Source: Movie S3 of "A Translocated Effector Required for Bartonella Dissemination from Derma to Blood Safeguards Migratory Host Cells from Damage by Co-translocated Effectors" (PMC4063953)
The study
Bartonella henselae (Bhe) uses a VirB type IV secretion system to deliver effector proteins (Beps) into host cells. The authors infect human umbilical vein endothelial cells (HUVECs) with bacteria lacking or re-expressing particular Beps and follow the cells by microscopy, to learn what the effector BepE does.

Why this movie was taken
It compares live cells infected with two strains, side by side. Left, labelled "Bhe dbepE": bacteria with the bepE gene deleted. Right, labelled "Bhe dbepEpE": the same mutant carrying a plasmid that expresses BepE. The HUVECs express LifeAct-mCherry, which marks F-actin, shown in grey scale. Automated widefield-type microscope (MD ImageXpress Micro); methods give 20× magnification and 200 bacteria per cell for infections. The printed clock (apparently days:hours:minutes) runs from 08:39 to 001:20:39, about 36 h, so roughly 20 min per frame, although the methods state 10 min. Imaging began after about 8 h of infection, so the clock probably counts from infection, but this is not stated. Scale bar 50 µm.

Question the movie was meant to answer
How do the shape, movement and condition of the cells change over time with each strain, and do the two differ?

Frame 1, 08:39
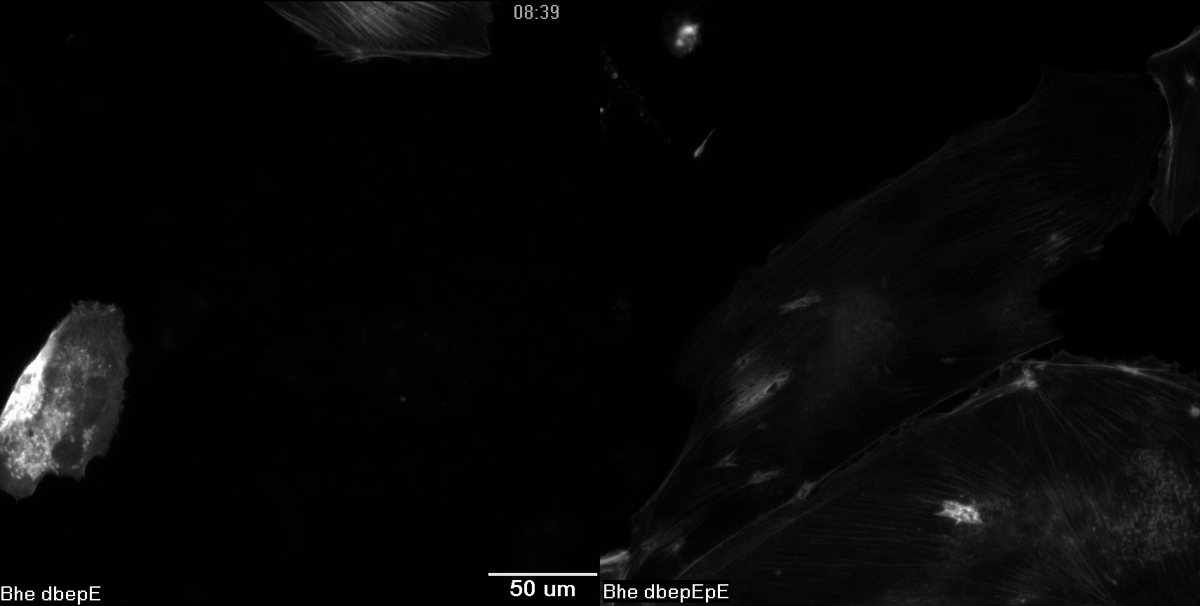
Endothelial cells hold their shape and move by balancing actin assembly at the leading edge against myosin-driven contraction of stress fibres and release of adhesions at the rear. *Bartonella* taps into this machinery: its VirB system injects several Beps at once, and from other work some of these remodel host actin during bacterial uptake, while BepA protects against apoptosis. The two strains differ in BepE, so the movie asks what the remaining effectors do to a moving cell when BepE is absent or restored.

At about 8.7 h, the HUVECs in both fields are attached and intact. With BepE restored, very large, thinly spread cells carry long, fine LifeAct-labelled stress fibres, and two lie closely side by side. Compact actin-rich patches within them could be sites of bacterial uptake or dense actin foci; the bacteria are unlabelled, so I can't tell. Without BepE, one cell at the field's edge shows parallel stress fibres, while a smaller one has a scalloped, spiky margin, few clear fibres and granular signal around dark, probably vacuole- or nucleus-like regions. That cell may already be stressed, or may simply express more LifeAct. With so few cells, and different starting densities, these differences can't yet be assigned to BepE.

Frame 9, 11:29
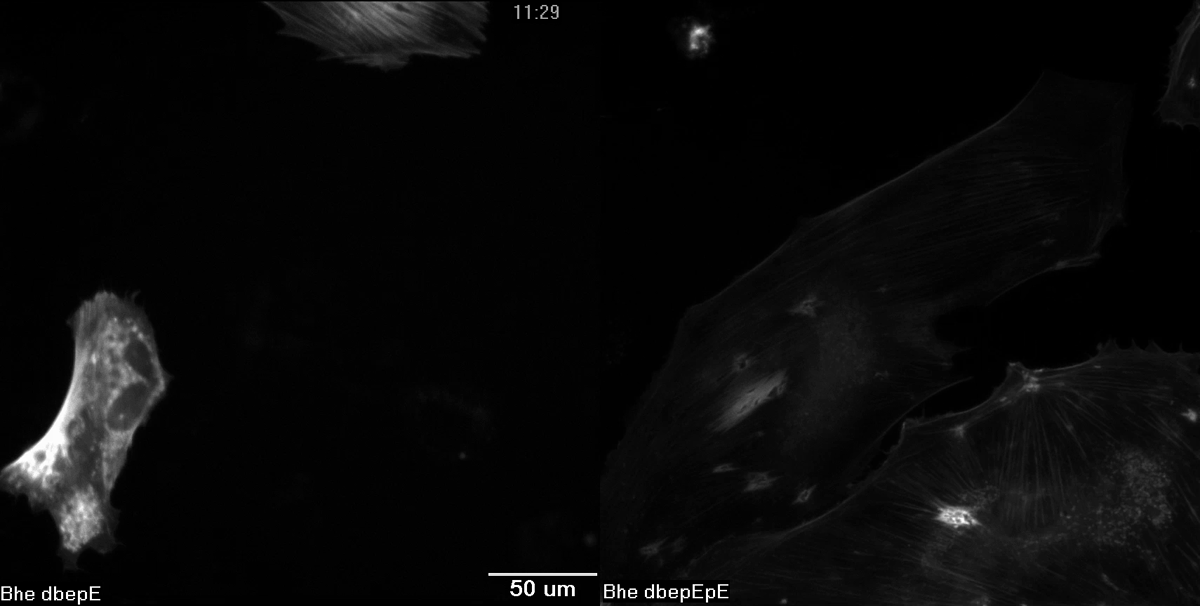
The HUVEC without BepE is actively migrating and polarising rather than simply failing, so my suggestion of early stress weakens. Over nearly three hours its body moves into open space. Its front sends out a thin ruffle around 10:30, and the opposite edge bows inward along a strong LifeAct-labelled bundle, as expected when myosin tension pulls between two anchored points. By 11:29 its rear has split into two lobes, probably because adhesions there release unevenly. Ringed vesicles appear at about 09:30, perhaps macropinosomes coated with actin. Two smooth oval areas that exclude the marker look like nuclei, so the cell may be binucleate.

With BepE, the large cells also remodel but stay broadly spread. The upper cell widens its narrow end into a lamella while withdrawing its margin from its neighbour, opening the gap. The neighbour's fibres fan into an edge focus, probably an anchorage under load. Its compact actin patches persist for hours, arguing against brief ruffles. One split rear does not yet show a BepE effect.

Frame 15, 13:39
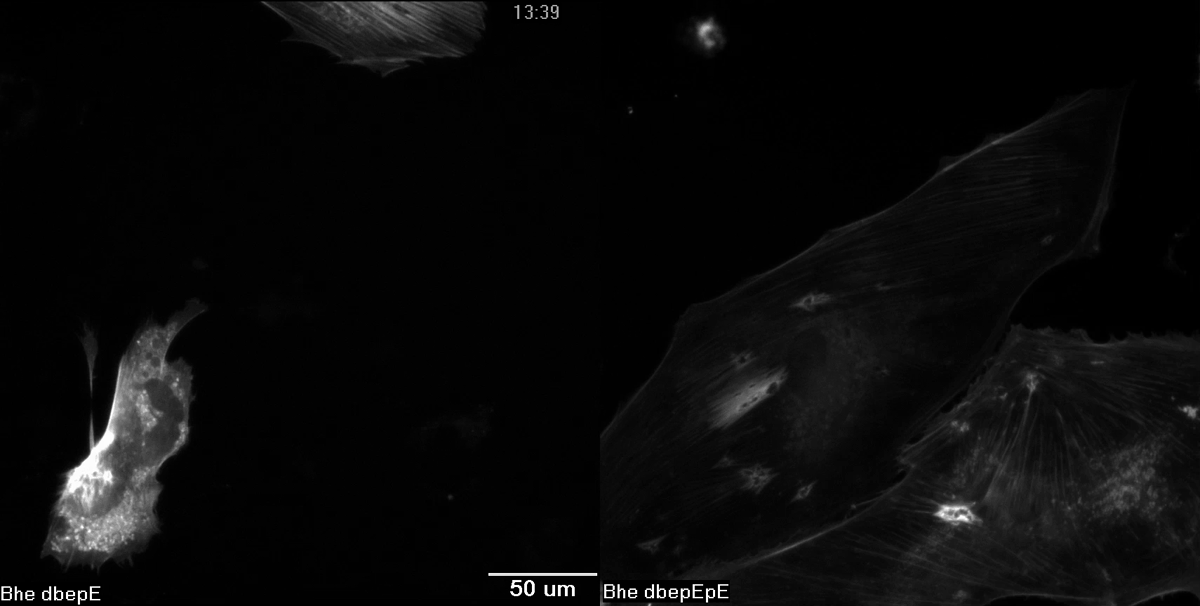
The HUVEC without BepE is failing to pull its ends in cleanly, and the trouble has moved to the end I called its front. The split rear resolved: its side lobe retracted by about 12:39. Meanwhile a small opening ringed by LifeAct had appeared near the opposite end by 12:09; it broke through into a notch by 12:39 and deepened. By 13:39 the body has pulled away, leaving a thread with a splayed tip, probably still held by adhesions, that joins the actin-rich bundle. Contractility evidently works, so slow adhesion release is a plausible weak point. Meanwhile the former rear spreads a spiky, granular lamella, suggesting that polarity is unstable or reversing. Its neighbour at the field's edge keeps its parallel fibres, so this is not uniform among cells exposed to this strain.

With BepE, the upper cell draws its broad lamella into a point without leaving a thread, while its neighbour advances and narrows the gap. The compact actin patches persist. The contrast is suggestive, but it rests on one cell.

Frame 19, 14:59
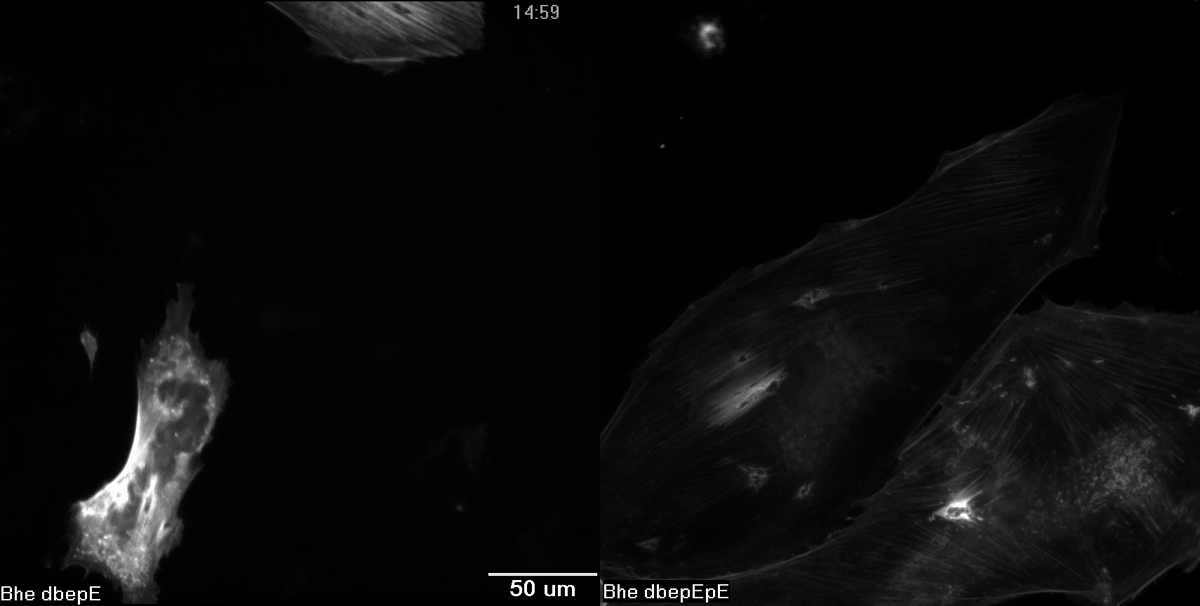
The HUVEC without BepE has now torn off part of itself, which supports the idea that its adhesions release too slowly. The thread thins by 13:59 and has parted by 14:19, leaving its splayed tip in place while the body moves away. This fragment keeps its LifeAct signal and draws in its short tail, so it is probably a sealed scrap of cytoplasm whose adhesions outlasted the tether. Migrating cells can shed such remnants normally, so one loss is not yet a BepE phenotype.

The body remains viable and contractile: its concave edge keeps a strong actin bundle, small lamellae spread around the nuclear end, and the opposite end lengthens. There, coarse bundles now border slit-like gaps, resembling the opening that preceded the last notch, though they could be vacuoles.

With BepE, the upper cell holds its shape while its neighbour's front ruffles forward. The neighbour's fan of fibres stays in place, and short fibres now reach its compact actin patch, suggesting that the patch bears some of the load. Neither cell visibly fragments.

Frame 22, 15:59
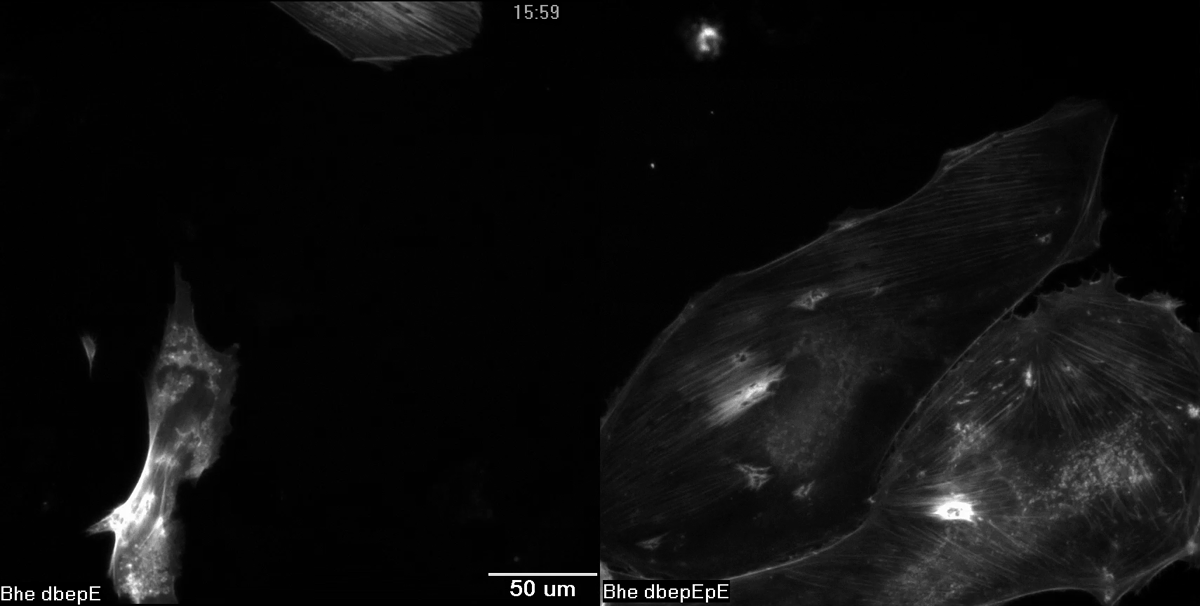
The HUVEC without BepE is being drawn out between two anchored ends, with its myosin tension focused through a narrowing waist. From 15:19 its lower side lobe shrinks, leaving by 15:59 a pointed spike on the strong LifeAct bundle, probably a few adhesions still gripping while the membrane around them withdraws. The nuclear end puts out a lamella sideways and keeps a thin tapered tip, and the lower end still reaches the field's edge, so neither end has clearly become the rear. The slit-like gaps I thought might become another notch have not broken through: the bundles beside them realign along the cell's axis. The shed fragment stays put and narrows slightly.

With BepE, the neighbour's front advances roughly 15 µm behind a spiky ruffle, while the upper cell barely moves. The neighbour's fan of fibres remains clear, so its tension-bearing framework travels with it. The overall brightening may be imaging, so I wouldn't read it as actin assembly.

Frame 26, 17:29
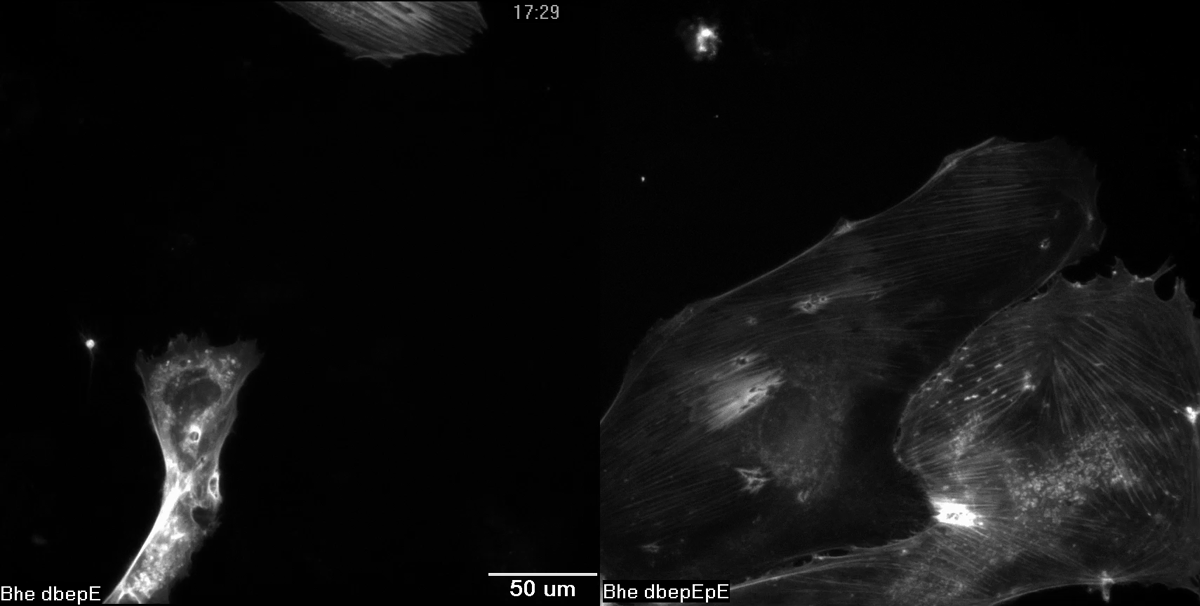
The HUVEC without BepE now releases adhesions that had held it. The spike on its contractile bundle is drawn in by 16:19, and the tapered tip collapses by 16:39, leaving only a fine retraction fibre that is gone by 16:59. Slow release is therefore not a uniform defect: it varies from site to site. The nuclear end then fans into a ruffled lamella, while the waist stays narrow under a strong LifeAct-labelled bundle. The side lobe is trimmed to a notch, which by 17:29 looks like an actin-rimmed opening. A ringed structure beside the nucleus persists for nearly an hour, perhaps a vacuole or macropinosome, or a gap through the thin cell. The shed fragment abruptly rounds up, probably losing most of its grip.

With BepE, the upper cell blunts its pointed end into a lamella. Its neighbour's side corner pulls back roughly 25 µm, mostly after 16:59, and stops at the compact actin patch, which suggests an anchorage there. The neighbour retracts this corner without leaving a long tail.

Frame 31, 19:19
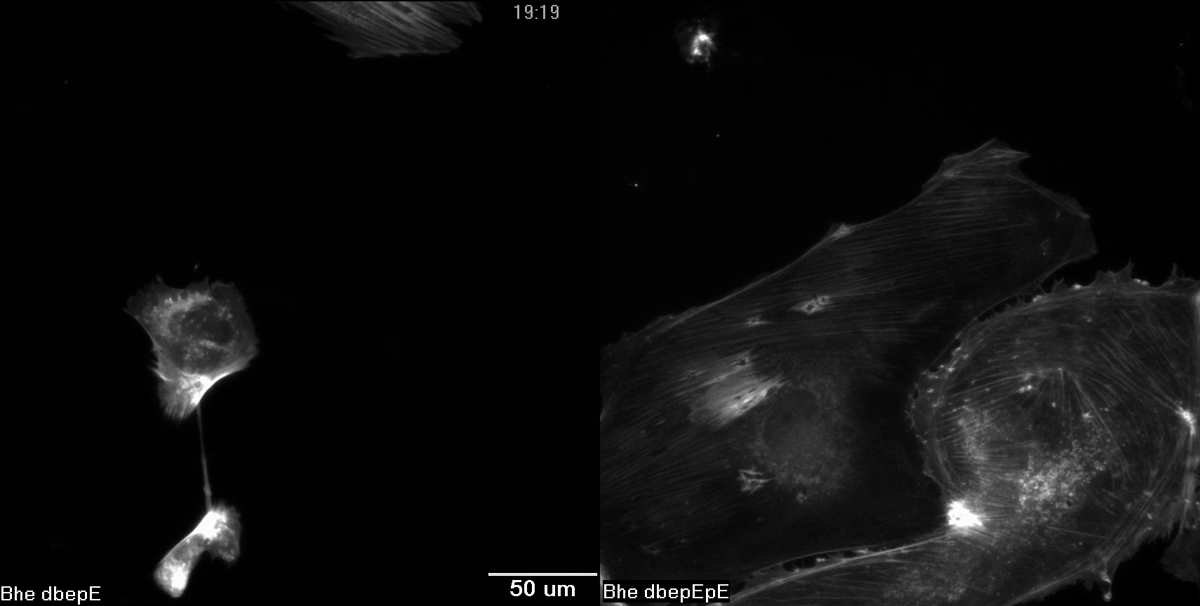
The HUVEC without BepE is coming apart at its waist: myosin tension is stretching the cytoplasm between two halves that no longer move together. Its lower end pulls free of the field's edge by 18:19, apparently leaving a small scrap, then contracts into a LifeAct-bright lobe. The waist collapses by 18:39, and by 19:19 only a thread about 45 µm long remains. The nuclear half meanwhile respreads with a lamella, so it is acting as the front, while the rear has shortened but not rejoined it. This supports faulty coordination between contraction and rear release more than loss of contractility. Cytokinesis seems less likely: the cell never rounded, and the rear shows no clear nucleus. The single nucleus-like area in front also weakens my binucleate guess. The notch closed by 17:59, so that was not where the cell divided. The older shed fragment is gone by 18:59, probably detached.

With BepE, the neighbour's margin ruffles and its fibres curve into arcs around the persistent actin patch; both large cells remain intact.

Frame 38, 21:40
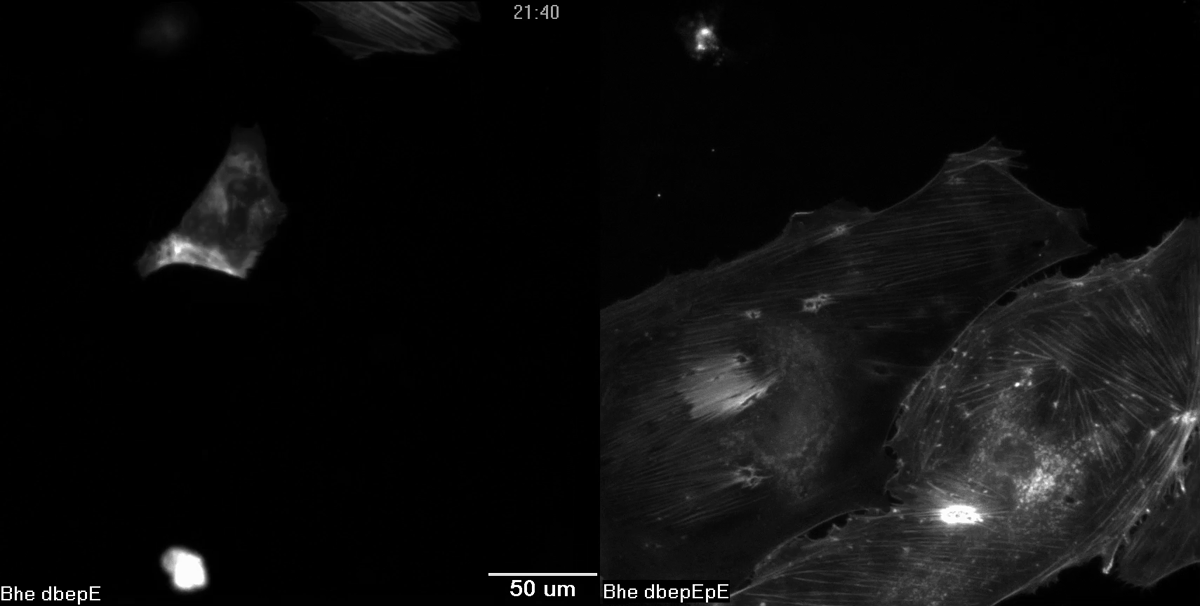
The HUVEC without BepE has now split in two, and the nuclear half survives as a motile cell. Its front keeps pulling away while the rear stays put, so the tether stretches to about 70 µm at 19:59 and 85 µm at 20:19, and has parted by 20:39. The strand left on the nuclear half shortens and is gone by 21:40. Freed of this load, that half gathers its rear into a concave LifeAct-labelled bundle and extends a tapered front, having moved about 60 µm in all. Contraction and polarity therefore still work, which again points to rear release as the weak step. The rear rounds into a compact, bright body with no visible nucleus, probably an anucleate fragment. Its brightness may largely reflect thickness, and its fate is unclear. This second, larger loss is harder to dismiss as normal shedding, but it is the same cell.

With BepE, the neighbour spreads toward the upper cell and extends an upper corner by 20:59. Its strongest fan of fibres now converges on a second focus, at the margin away from the upper cell, so its load is probably shifting to that side. The actin patch persists, and both cells stay connected, with at most a tiny slit in the upper cell's lamella at 21:40.

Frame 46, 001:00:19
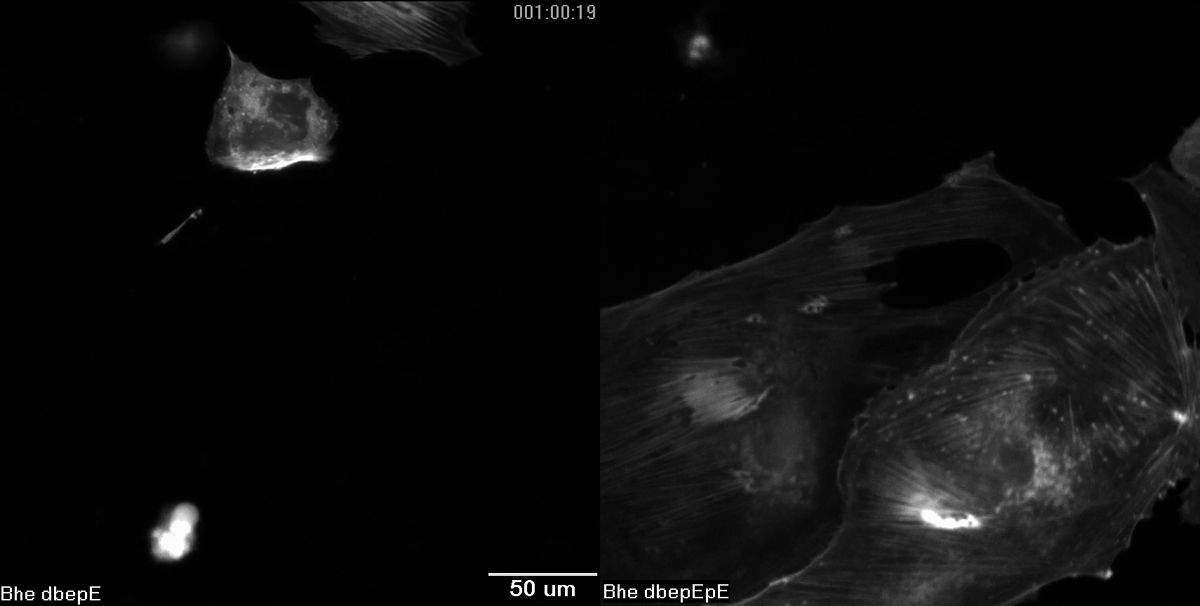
The HUVEC without BepE repeats its rear-release problem on a smaller scale. The nuclear half moves roughly 50 µm from where it was, but its trailing corner stays anchored and draws out into a thin tail by 22:39. The tail lengthens, then parts by 23:59, leaving a stranded LifeAct-labelled thread while the rear bundle flattens and the cell broadens. Small rings near that bundle at 22:39–22:59, perhaps macropinosomes, are transient. The large fragment becomes two-lobed but does not respread, consistent with an anucleate remnant.

With BepE, the upper cell is no longer intact in outline: an opening about 13 µm long is clear in its thin lamella by 21:59 and widens to about 65 µm long, bordered by fibres but without a strong actin ring. Tension probably pulls the thin cytoplasm apart faster than protrusion can reseal it. So BepE does not prevent such openings, though the cell remains connected around this one. The neighbour advances, closing the gap between them and perhaps overlapping the upper cell. Its compact actin patch starts to splay, lengthening from roughly 22 to 36 µm and sending a fan of fibres toward the advancing margin.

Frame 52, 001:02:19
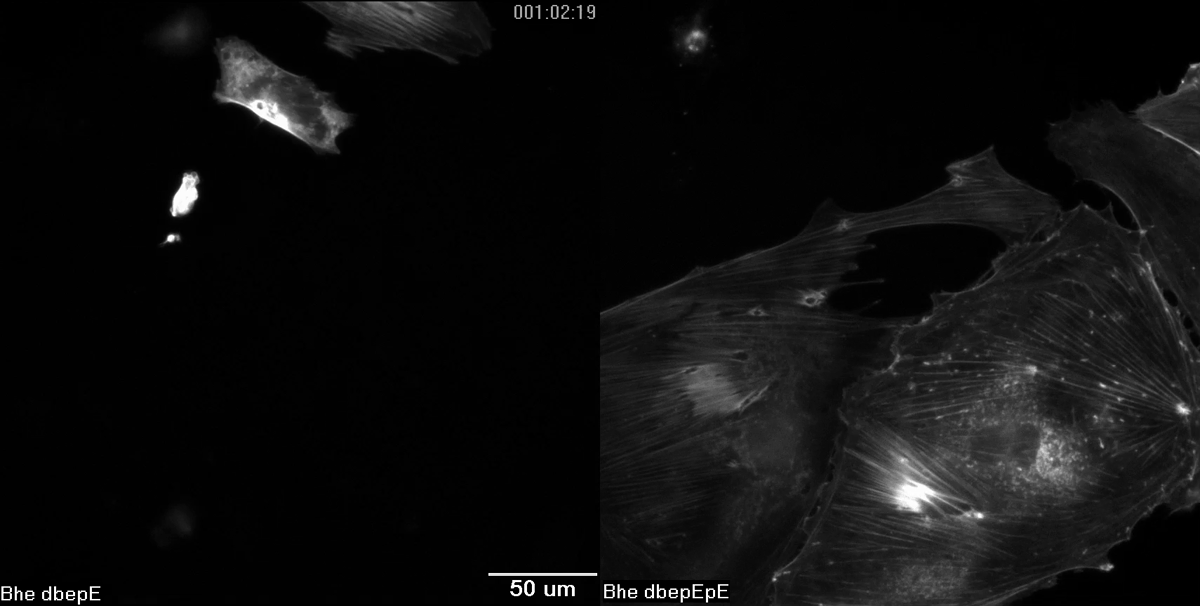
The HUVEC without BepE loses another piece of itself, but this one begins as a protrusion, so my emphasis on slow rear release was too narrow. From 00:39 the cell pushes a lamella past its contractile bundle toward the stranded thread, and by 01:19 it is an arm about 40 µm long. The bundle then runs into the arm's base; the arm narrows by 01:39, is a thread by 01:59 and has parted by 02:19. The failure probably lies in coordinating competing fronts, with contraction cutting across an arm still anchored at its tip. The nuclear half again survives, with a ringed vesicle or two, perhaps macropinosomes, at its concave edge. The older large fragment abruptly fades to a blur by 00:39, probably lifting off the substrate.

With BepE, the upper cell's opening lengthens to about 85 µm, leaving thin retraction fibres jutting into it from one side, yet the cell stays connected. Its neighbour's actin patch goes on splaying, its bright core breaking into a broad fan of stress fibres, so this long-lived structure can be remodelled. A third cell spreads in alongside.

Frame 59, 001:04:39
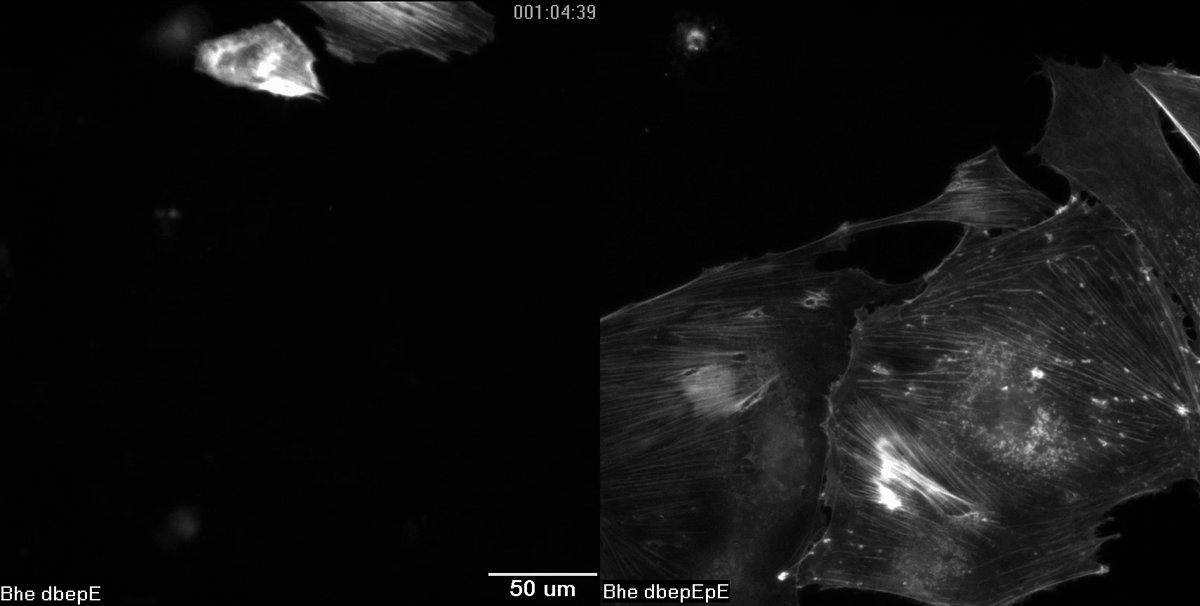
The HUVEC without BepE again leaves its trailing corner behind: its concave LifeAct-labelled bundle draws the corner into a tail by 03:19, which has parted by 03:59, leaving only a speck. This loss is trivial and could pass for ordinary shedding, so what recurs is late release, with a varying cost. Afterward the cell becomes more compact and its LifeAct signal rises along the rear; this could be thickening, tension no longer opposed by anchors, or early distress, although the quiet neighbour brightens too, so part may be imaging. The fragment left by the severed arm never respreads. It rounds into a lobed body by 03:59, then abruptly vanishes by 04:39 except for faint traces, so it has detached or lysed.

With BepE, the opening in the upper cell halves in area and is now roughly 70 µm long. A lamella, apparently the upper cell's own, spreads in from below after 03:39, while the neighbour's ruffling margin advances beside it. The strip above meanwhile thins to a strand about 5 µm wide that still holds, so stretching occurs here too, without severing so far. The neighbour's unravelling patch becomes curved bundles, and the third cell extends about 25 µm into open space while closing on the neighbour.

